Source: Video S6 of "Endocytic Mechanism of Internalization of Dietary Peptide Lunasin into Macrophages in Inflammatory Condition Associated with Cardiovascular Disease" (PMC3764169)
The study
The authors use human THP-1 monocytes differentiated into macrophages to study how lunasin, a soybean peptide with an Arg-Gly-Asp cell-adhesion motif, enters cells under inflammatory conditions, and how this relates to αVβ3 integrin.

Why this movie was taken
To follow free intracellular calcium in living macrophages. Cells were loaded with the calcium dye Fluo-4 AM and imaged by laser-scanning confocal microscopy, in 2D frames. Rainbow pseudocolour shows intensity: blue lowest, red highest. Captioned parts: a) culture media control; b) lunasin; c) LPS-stimulated cells given lunasin; d) cells pretreated with echistatin (an αVβ3 inhibitor, 400 nM), then lunasin. Lunasin was 1 µM. The first frame is labelled "SI 6a"; the parts appear to play one after another, but this and where each begins are not confirmed, and the last frame has no label. In the original recordings treatment was added at frame 100 (1.67 min), with monitoring to frame 400 (6.67 min), about 1 s per frame; file frames may not match these. No clock or scale bar is visible in the frames checked.

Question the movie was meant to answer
Does the calcium signal in the macrophages change during the recording, and does it differ between the conditions?

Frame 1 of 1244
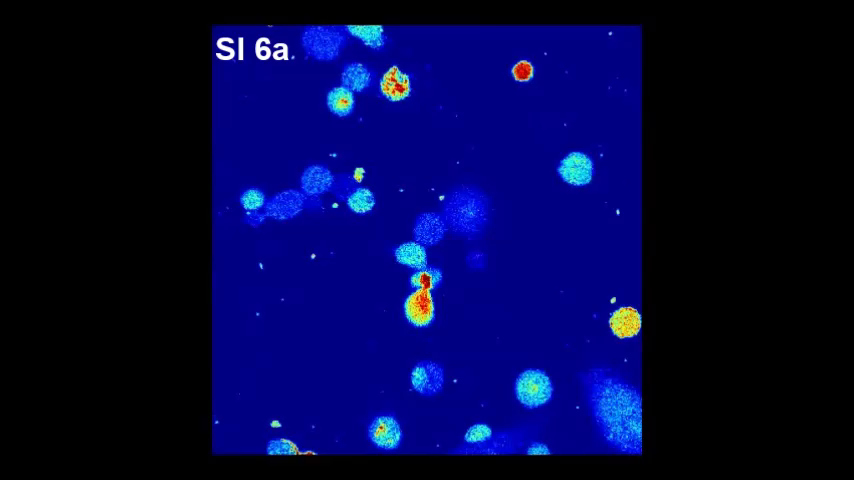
These are THP-1 macrophages, human monocyte-derived cells that hold resting cytosolic calcium near 100 nM by pumping it out across the plasma membrane and into the endoplasmic reticulum. When a receptor activates phospholipase C, IP3 opens the ER stores and calcium entry from outside often follows, so a real response should brighten Fluo-4 within seconds. Integrins such as αVβ3 bind RGD motifs and in other cells can trigger such signals. The experiment asks whether lunasin does so here, and whether LPS or blocking αVβ3 with echistatin alters it. This first part, labelled 6a, should be the medium control, presumably before anything is added.

The population is already uneven. Most cells are rounded with low to moderate Fluo-4 signal, and one large, dim cell looks more spread. A few are near the top of the scale, including a small, compact, uniformly bright cell that may be stressed or dying. Several others carry local hot spots, perhaps dye trapped in organelles or calcium-rich regions. Fluo-4 is not ratiometric, so dye loading, cell thickness and focal plane could produce much of this spread. One frame therefore cannot rank calcium between cells; each cell's change from its own baseline will be the useful measure.

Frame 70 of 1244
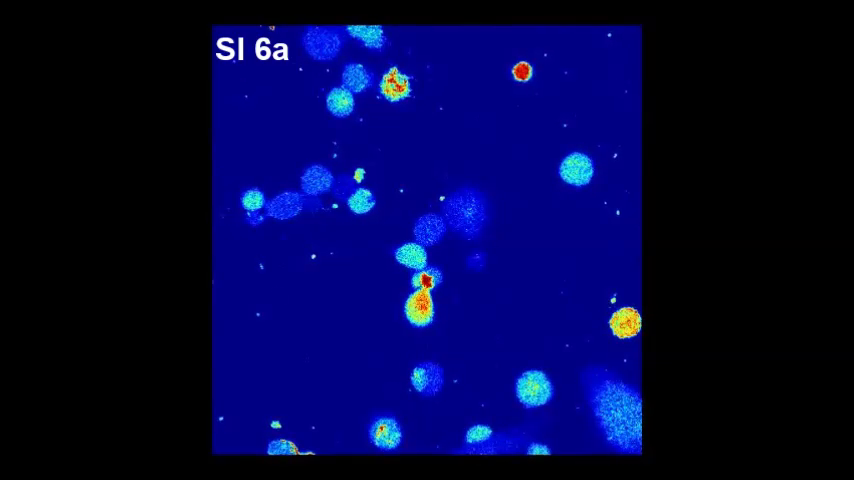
The macrophages hold their calcium steady through this stretch of what should be the medium control. Nearly every cell keeps its own Fluo-4 level, from the dim, spread cell to the compact, very bright one, and no rise appears in single cells or passes between neighbours. Resting pumping and leak are probably balanced, and the starting unevenness is a stable trait of each cell rather than a set of calcium spikes caught midway.

The one clear exception is a round cell beside the ragged bright one. It kept a small internal hot spot for most of the interval, then lost it late and fairly abruptly, while the rest of its cytoplasm stayed about the same. A calcium-rich or dye-filled organelle could have emptied or moved. A slight focus shift seems more likely, because hot spots in other cells shrink or change outline at about the same time. The pear-shaped cell also dims modestly, which bleaching or focus could explain.

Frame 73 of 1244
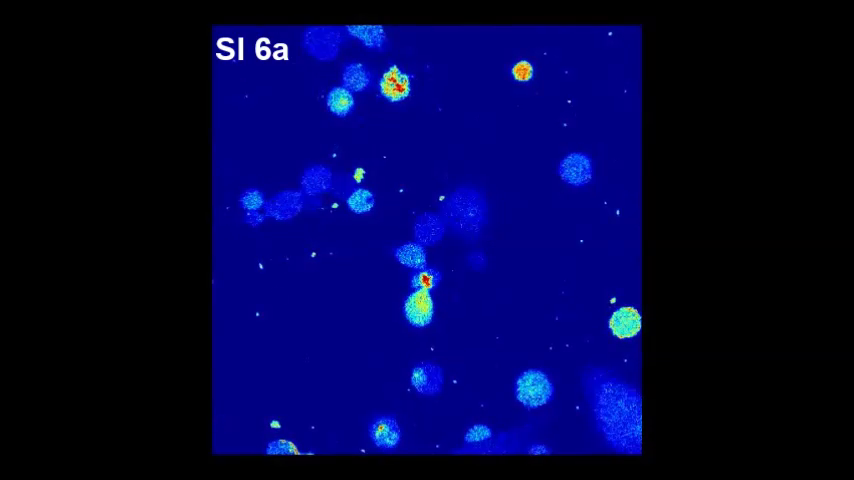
Nearly all the macrophages lose Fluo-4 signal together within two or three frames, a sudden step unlike the steady baseline before. The pear-shaped cell, its neighbours, the large spread cell and even the compact, very bright cell all dim, with little change in outline. A real fall in calcium would need pumps to clear it almost simultaneously in unconnected cells with very different starting levels, and no rise came first to be cleared. No wave passes from cell to cell either.

A focal-plane shift is more likely: small particles between the cells hold their signal or brighten, which argues against a simple drop in laser power. A round cell beside the ragged one also shows a clearer central spot, favouring the earlier focus explanation. If the four parts are equally long, medium addition would fall near here, so pipetting may have disturbed the dish, but that is a guess. Later responses should be judged from this new, lower baseline.

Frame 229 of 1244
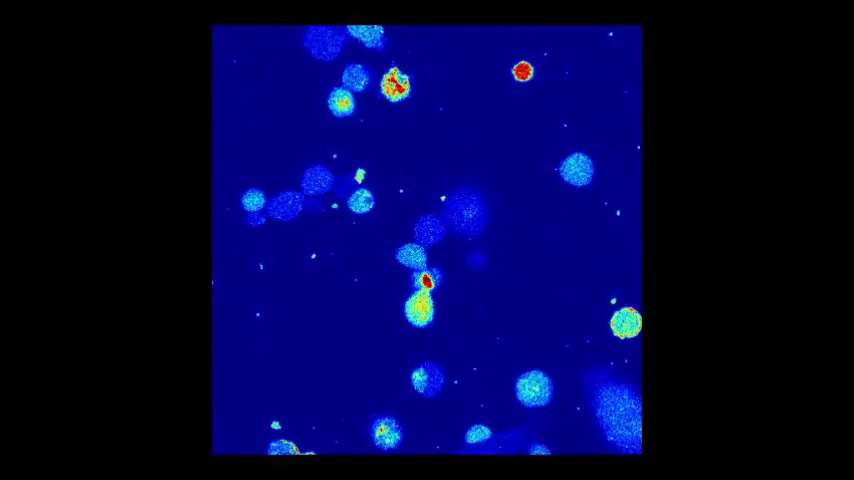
The macrophages regain Fluo-4 signal with no whole-cell calcium spike, no wave between neighbours and no change in cell shape. The pear-shaped cell, the isolated round cells and the central spot of the cell beside the ragged one all brighten, generally fastest in the first 20–30 frames and then slowly, mostly stopping short of their starting level. An IP3-driven release would usually rise within seconds and then decay, often at different times in different cells.

One cell does show something briefer. In the large, dim, rounded cell next to the chain above the pear-shaped cell, a small patch doubles its signal near frame 163, and another patch does so near frame 214, each gone three frames later. A local calcium puff would fit, though a bright fragment drifting through the section is possible.

Particles between the cells fade by about a third soon after the step, then recover much of their signal alongside the cells. They are therefore not a simple mirror image, but a disturbed focus still explains the shared recovery better than pumping. The compact bright cell climbs back to its starting level, so a slow leak could add to the focus effect. The same cells remain after the label disappears, so this is still the medium control, with no convincing whole-cell response.

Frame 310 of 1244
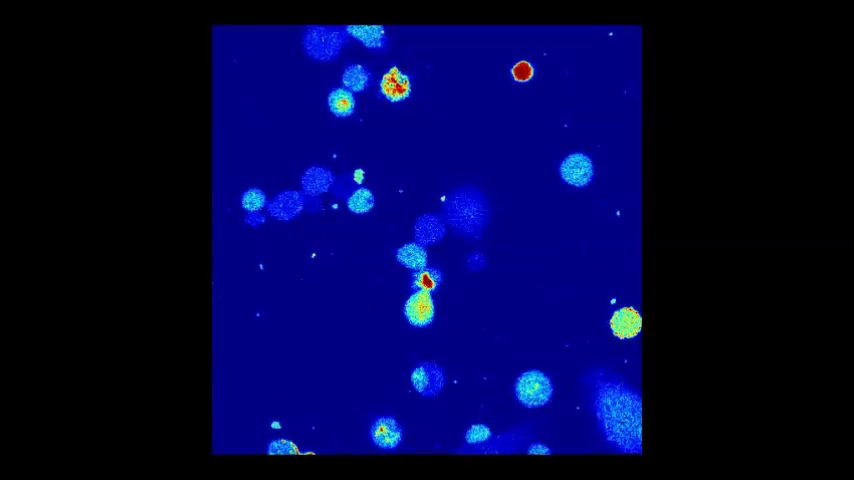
The macrophages reach what is probably the end of the medium control, if the four parts are equally long, still without a calcium transient. Most cells, including the pear-shaped one, the dim ones and the large spread one, hold nearly the same Fluo-4 level, so resting leak and pumping appear balanced again. The earlier recovery has largely levelled off, although particles between the cells keep fading, which suggests a little residual focus drift.

Two cells diverge from the rest. The compact bright cell creeps up to the top of the scale, where any further rise would be hidden, and the round cell with the bright rim at the field's edge brightens gradually through its interior. Because most neighbours barely change, focus alone explains these two less well. A slow calcium leak in stressed cells, or continued release of active dye from its ester, is possible. Neither cell shows the rapid rise and decay of receptor-driven release, so such slow, cell-specific drift must be discounted when judging the lunasin recordings.

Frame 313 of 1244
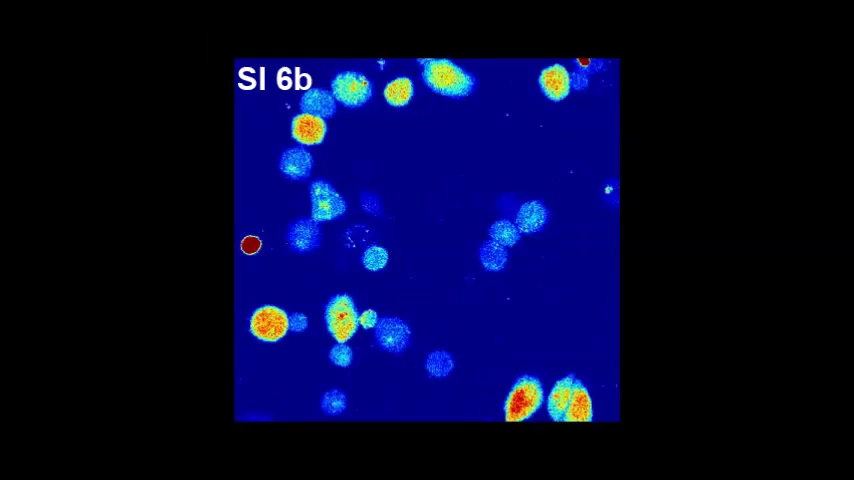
A new dish of macrophages replaces the control cells. The label 6b marks it as the lunasin part, and its start just after frame 310 supports four roughly equal parts. The change in Fluo-4 pattern is therefore a change of field, not a response. If the timing is scaled evenly, lunasin arrives near frame 390, so these cells should still be at rest.

More of these macrophages sit high on the scale than in the control field, including a large round cell, an oval cell with a central hot spot and the elongated cells at the field's edge, often beside dim neighbours. With peptide presumably not yet added, dye loading, cell thickness or detector settings could explain this, as could real differences in resting calcium. Another compact cell is already saturated, possibly stressed or dying, and cannot report a further rise. The dim and intermediate cells have the most headroom and should be the best reporters of any lunasin-triggered release.

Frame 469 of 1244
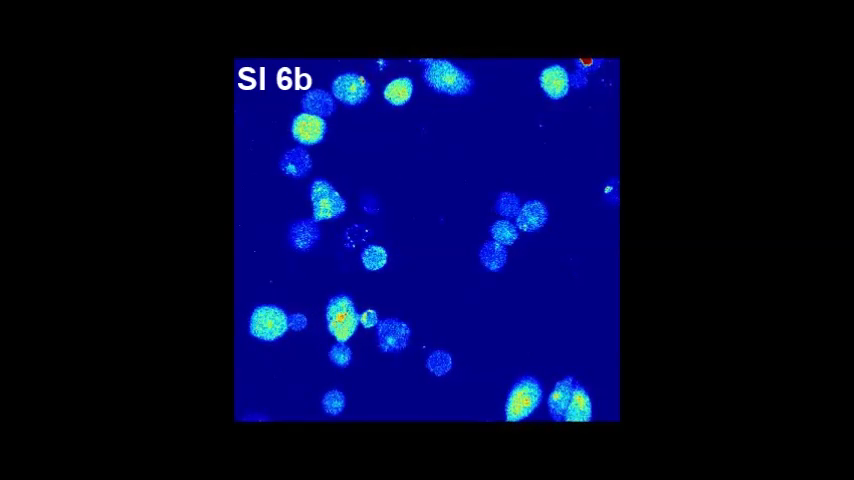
The macrophages show no shared calcium spike, but one cell fires. The dimmest cell of the four-cell cluster holds its baseline until frame 463, jumps almost threefold on the display scale by 466, and has already lost over a third of that rise by 469. Its whole body brightens within about 4 s, if the part is evenly compressed, while its neighbours hold steady, so calcium release or entry fits far better than focus. It comes a little under two minutes after the apparent addition and in one cell only, so lunasin is not shown to be the trigger.

Addition probably falls at frames 379–385. The field jolts, a second saturated body appears at the edge, and the saturated compact cell is swept from its place. Most cells dim, many by 10–30%, yet five, including the middle cell of the cluster, brighten by 8–22%. Those gains mostly fade as the speckled cell recovers, so a focus shift across cells at different heights explains them better than calcium.

Before this, the brightest cells had already lost up to about 35% of their Fluo-4 signal, while the triangular cell kept its level. Settling after handling, dye loss or bleaching could explain that, but lunasin cannot, if it arrives with the jolt.

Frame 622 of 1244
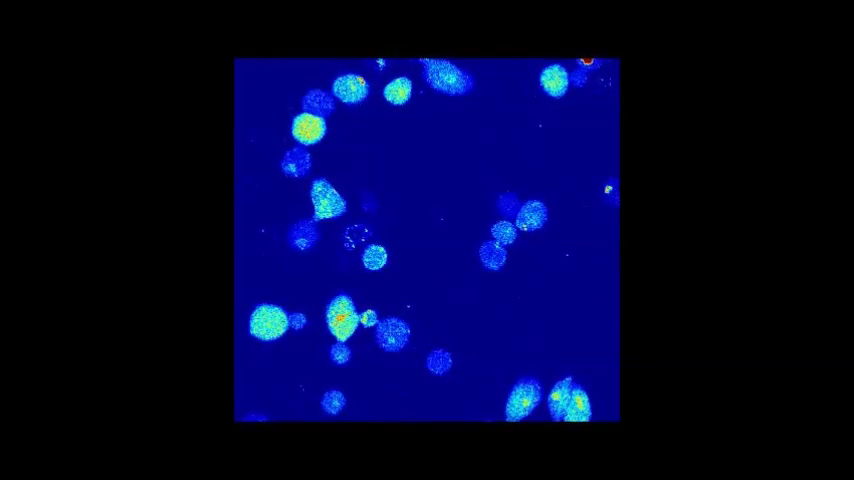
The macrophage that fired restores its resting calcium: its Fluo-4 signal falls back to baseline by about frame 487, roughly 25 s after the peak, and then stays flat with no change in outline. The steep rise and decay make this a true calcium transient. In other work, ATP-evoked calcium in THP-1 macrophages decays over about 19 s (PMC5713231), a similar clearance rate, though nothing here shows that ATP was the trigger.

Its larger neighbour shows smaller, local events. A patch at its outer side brightens by about 70% near frame 562, faintly at 577 and by over a third near 589, each mostly gone three frames later. Repetition at one place favours a local release site over passing debris. No wave passes between the cells.

The rest of the population stays quiet. The bright round cell near the start of the curved row holds its high level, while the broader elongated cell at the edge keeps dimming slowly, probably through bleaching, dye loss or focus. The speckles sharpen gradually, which fits drift.

Lunasin alone therefore gives no population-wide response. One spike and a few local flashes cannot be assigned to it, and receptor binding or uptake is not ruled out.

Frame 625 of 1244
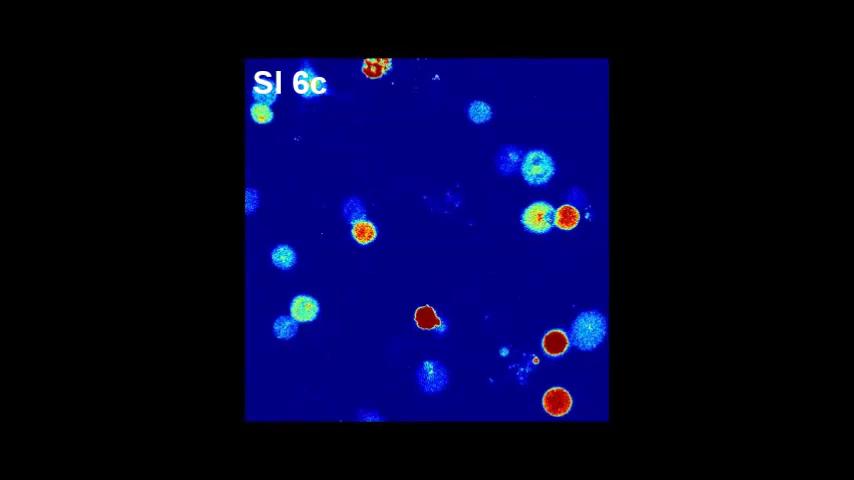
A new dish of macrophages is now in view: the label 6c marks LPS-stimulated cells due to receive lunasin, so the change in Fluo-4 pattern is a change of sample, not a response. The switch again fits four roughly equal parts, which would put lunasin near frame 700, so these cells show the LPS-treated state before peptide.

About six cells sit near or at the top of the scale, more than in either earlier dish, while others beside them stay dim. LPS acts through TLR4 and, in other macrophage studies, can alter calcium handling, so raised resting calcium in a subset is possible. Dye loading, detector settings or stress could do the same. The compact saturated cell with a lumpy outline and a small bud looks probably injured, and the scattered speckled clusters may be remnants of dead cells.

The saturated cells would hide a further rise, so the dim and intermediate rounded cells are the ones to follow.

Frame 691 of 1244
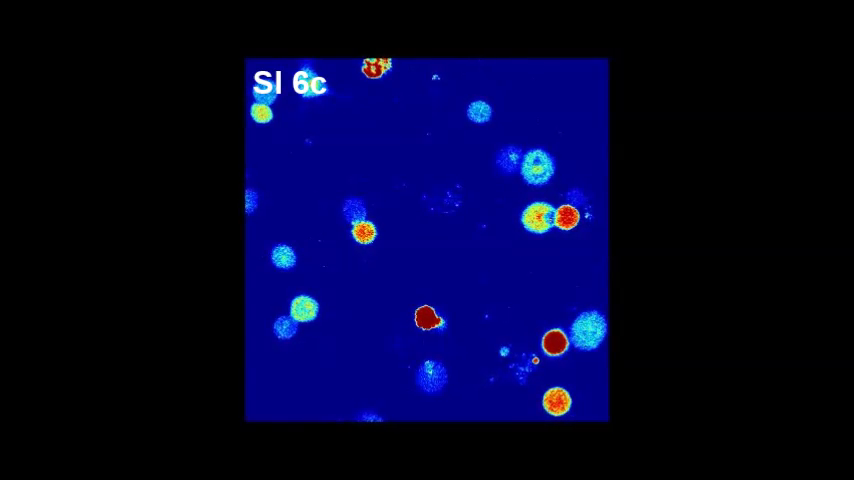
The LPS-stimulated macrophages mostly hold steady before the estimated lunasin addition near frame 700, but a few drift slowly in opposite directions. The bright round cell at the field's edge steadily loses Fluo-4 signal while keeping its size and outline. Its large, dim neighbour beyond the saturated cell brightens gradually across its whole body, and the paler partner of the touching pair rises slightly. Nothing spikes and decays, and no wave crosses between cells.

Bleaching or a laser change should push all cells the same way, so neither explains the whole pattern. Focus drift could raise some cells and lower others if they sit at different heights, but the stable outlines offer it little support. The dimming cell may be restoring its calcium or losing dye; macrophages are known to export such dyes through anion transporters. The brightening cells may have a slow calcium leak or still be releasing active dye from its ester.

These trends probably precede peptide, so continued drift at the same rate should not be credited to lunasin.

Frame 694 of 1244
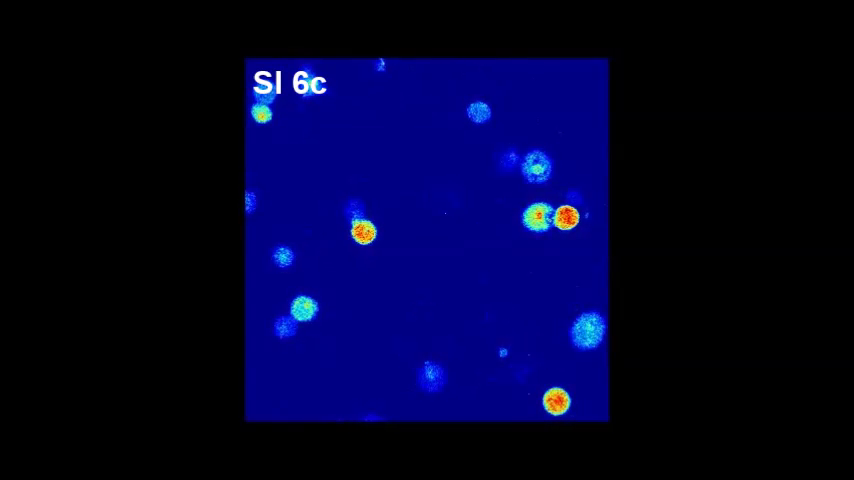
Three macrophages at the top of the scale vanish within about three frames, most likely because fluid flow during lunasin addition sweeps them away. The lumpy cell with a bud, the round saturated cell and most of the ragged cell at the field's edge are lost, along with a small bright particle, while the other cells keep their positions. Poor attachment would fit the earlier suspicion that the lumpy cell was injured. Simultaneous lysis is less likely, since no dim ghosts remain, and calcium clearance would not erase whole cells.

The remaining macrophages mostly dim together, many by a quarter or more, and the speckled clusters fade to a blur, so a focus shift probably accompanies the flow. Central spots now stand out in some cells. No cell shows a calcium spike.

Similar disturbances came at a comparable point in both earlier parts, strengthening the pipetting explanation. Lunasin has probably just arrived, so responses should be judged in the attached cells, from this lower baseline.

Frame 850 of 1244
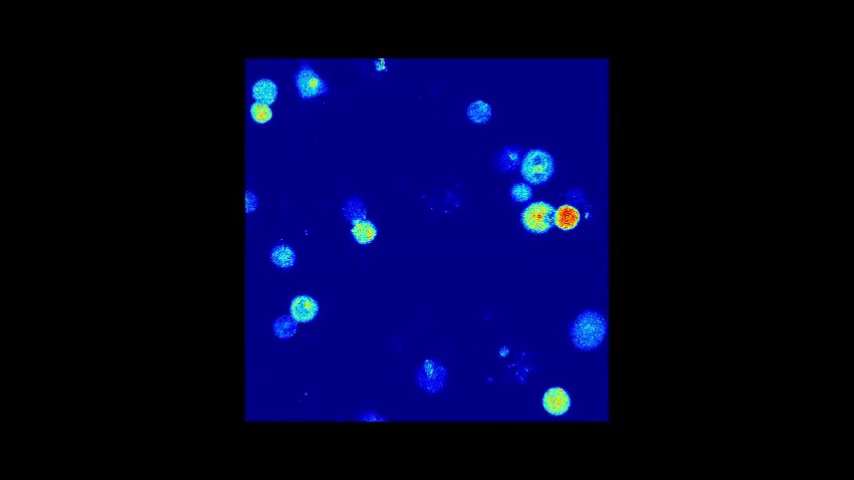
A few LPS-stimulated macrophages now signal with calcium, although the population does not. The dim cell touching the brighter partner of the pair fires near frames 745 and 820, each time rising about 2.5-fold on the display scale within three frames and returning to baseline in 9–12 frames, roughly 12–15 s. The brighter partner surges repeatedly, near frames 706, 721, 739, 760, 781 and 802, by about 10–25% each time, and sags between surges. This looks like a calcium oscillation with a period near 20–27 s. Smooth neighbours argue against focus or laser changes. Before addition that cell sat near the top of the scale, where surges could be hidden. At frame 850 the upper cell of the pair near the field's corner is also up by about a third.

Cycles of store release and refilling are the probable cause. LPS makes THP-1 cells release ATP (PMC3618444), which could drive them; lunasin could contribute, but nothing here separates the two.

Elsewhere the bright cell beside the dim partner, the bright cell near the opposite corner and the large edge cell dim by frame 720, then largely level off, while most others recover slowly from the addition. A small round cell appears at about frames 733–736 between the ring-like cell and the pair and stays; it probably floated in and settled.

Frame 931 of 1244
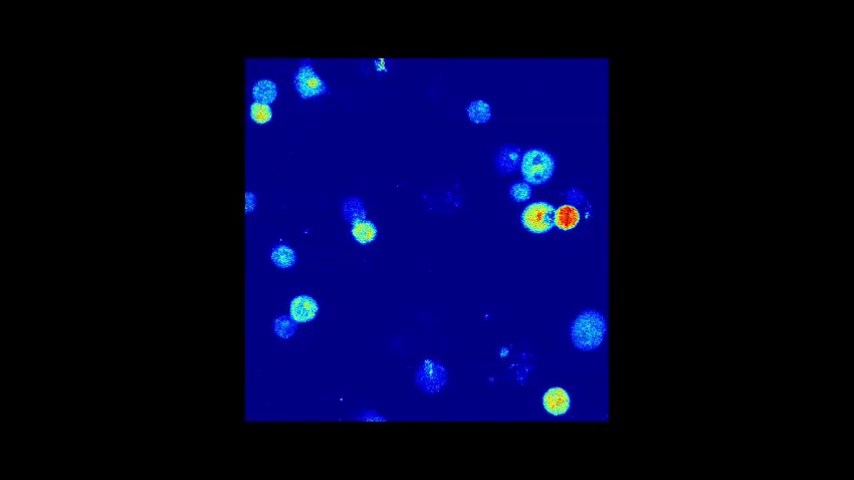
The LPS-stimulated macrophages keep signalling in one or two cells while the rest hold calcium nearly steady. The upper cell of the pair near the field's corner, caught at a brief peak at frame 850, falls back by about 859 and then stays near its baseline, while its brighter partner barely changes. The rise and fall last only about 15 s and leave the outline unchanged, so a calcium transient fits better than dye loss or focus.

The brighter cell of the touching pair goes on surging, near frames 856, 868, 892 and 919, by about 5–10% each. The surges are smaller and less regular than before, and near-saturation may clip them. The dim cell beside it, which fired twice earlier, is now silent, and no wave crosses between them. The ring-like cell, the large edge cell and most dim cells keep their Fluo-4 level, and the small cell that probably settled holds both place and signal.

This dish therefore ends with spikes or oscillations in only three cells and no shared response. No LPS-only recording is shown, so LPS, lunasin, handling or chance could each underlie the activity. Peptide uptake could still proceed without a global rise.

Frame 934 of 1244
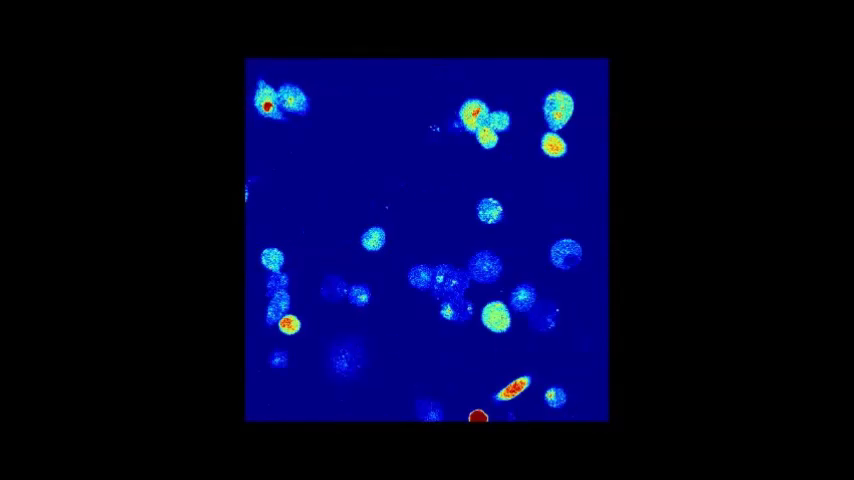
A new dish of macrophages has replaced the LPS-stimulated cells. No label is visible, but the evenly spaced switches point to part d, the echistatin-pretreated cells, so the change in Fluo-4 pattern is a change of sample, not a response. If the timing holds, lunasin should arrive near frame 1005, and these cells would show the state with αVβ3 already blocked.

Echistatin is a disintegrin that carries its own RGD motif, and in other cells it can weaken integrin attachment. Most cells here are rounded, but so were those in the earlier dishes, so their shape does not reveal such an effect.

Resting signal is again uneven: a merged cluster of dim cells lies beside a brighter cell, while a spindle-shaped cell and a saturated cell at the edge sit at or near the top of the scale. One cell's saturated spot is probably dye in an organelle or a local calcium-rich region. The dim cluster and intermediate round cells have the most room to report a rise.

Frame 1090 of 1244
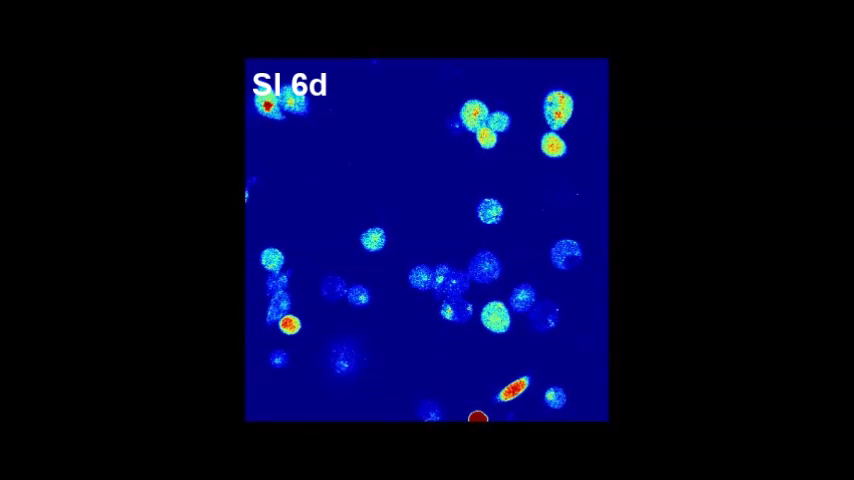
The echistatin-pretreated macrophages hold their calcium nearly steady through the estimated lunasin addition near frame 1005, and the label 6d now confirms the part. No cell fires a spike or oscillates, and no wave passes between neighbours. The dim cluster and intermediate round cells, which had the most room to report a rise, stay near baseline.

A disturbance between frames 1003 and 1006 fits addition. A drifting clump of particles goes, and most cells dim by around a tenth; the large diffuse cell loses about 40% and the spindle-shaped cell about a quarter, and both recover by frame 1090. A brief focus shift explains this better than calcium clearance. Hot spots strengthen in the upper cell of the bright pair but shrink in the largest cell of the trio, probably because the optical section crosses different organelles.

The cells also keep their places, so αVβ3 blockade has not visibly loosened them. The isolated spikes seen after lunasin in the two unblocked dishes have no counterpart here so far. That would fit a need for αVβ3, but so few cells fired there that silence in one field cannot be read as inhibition.

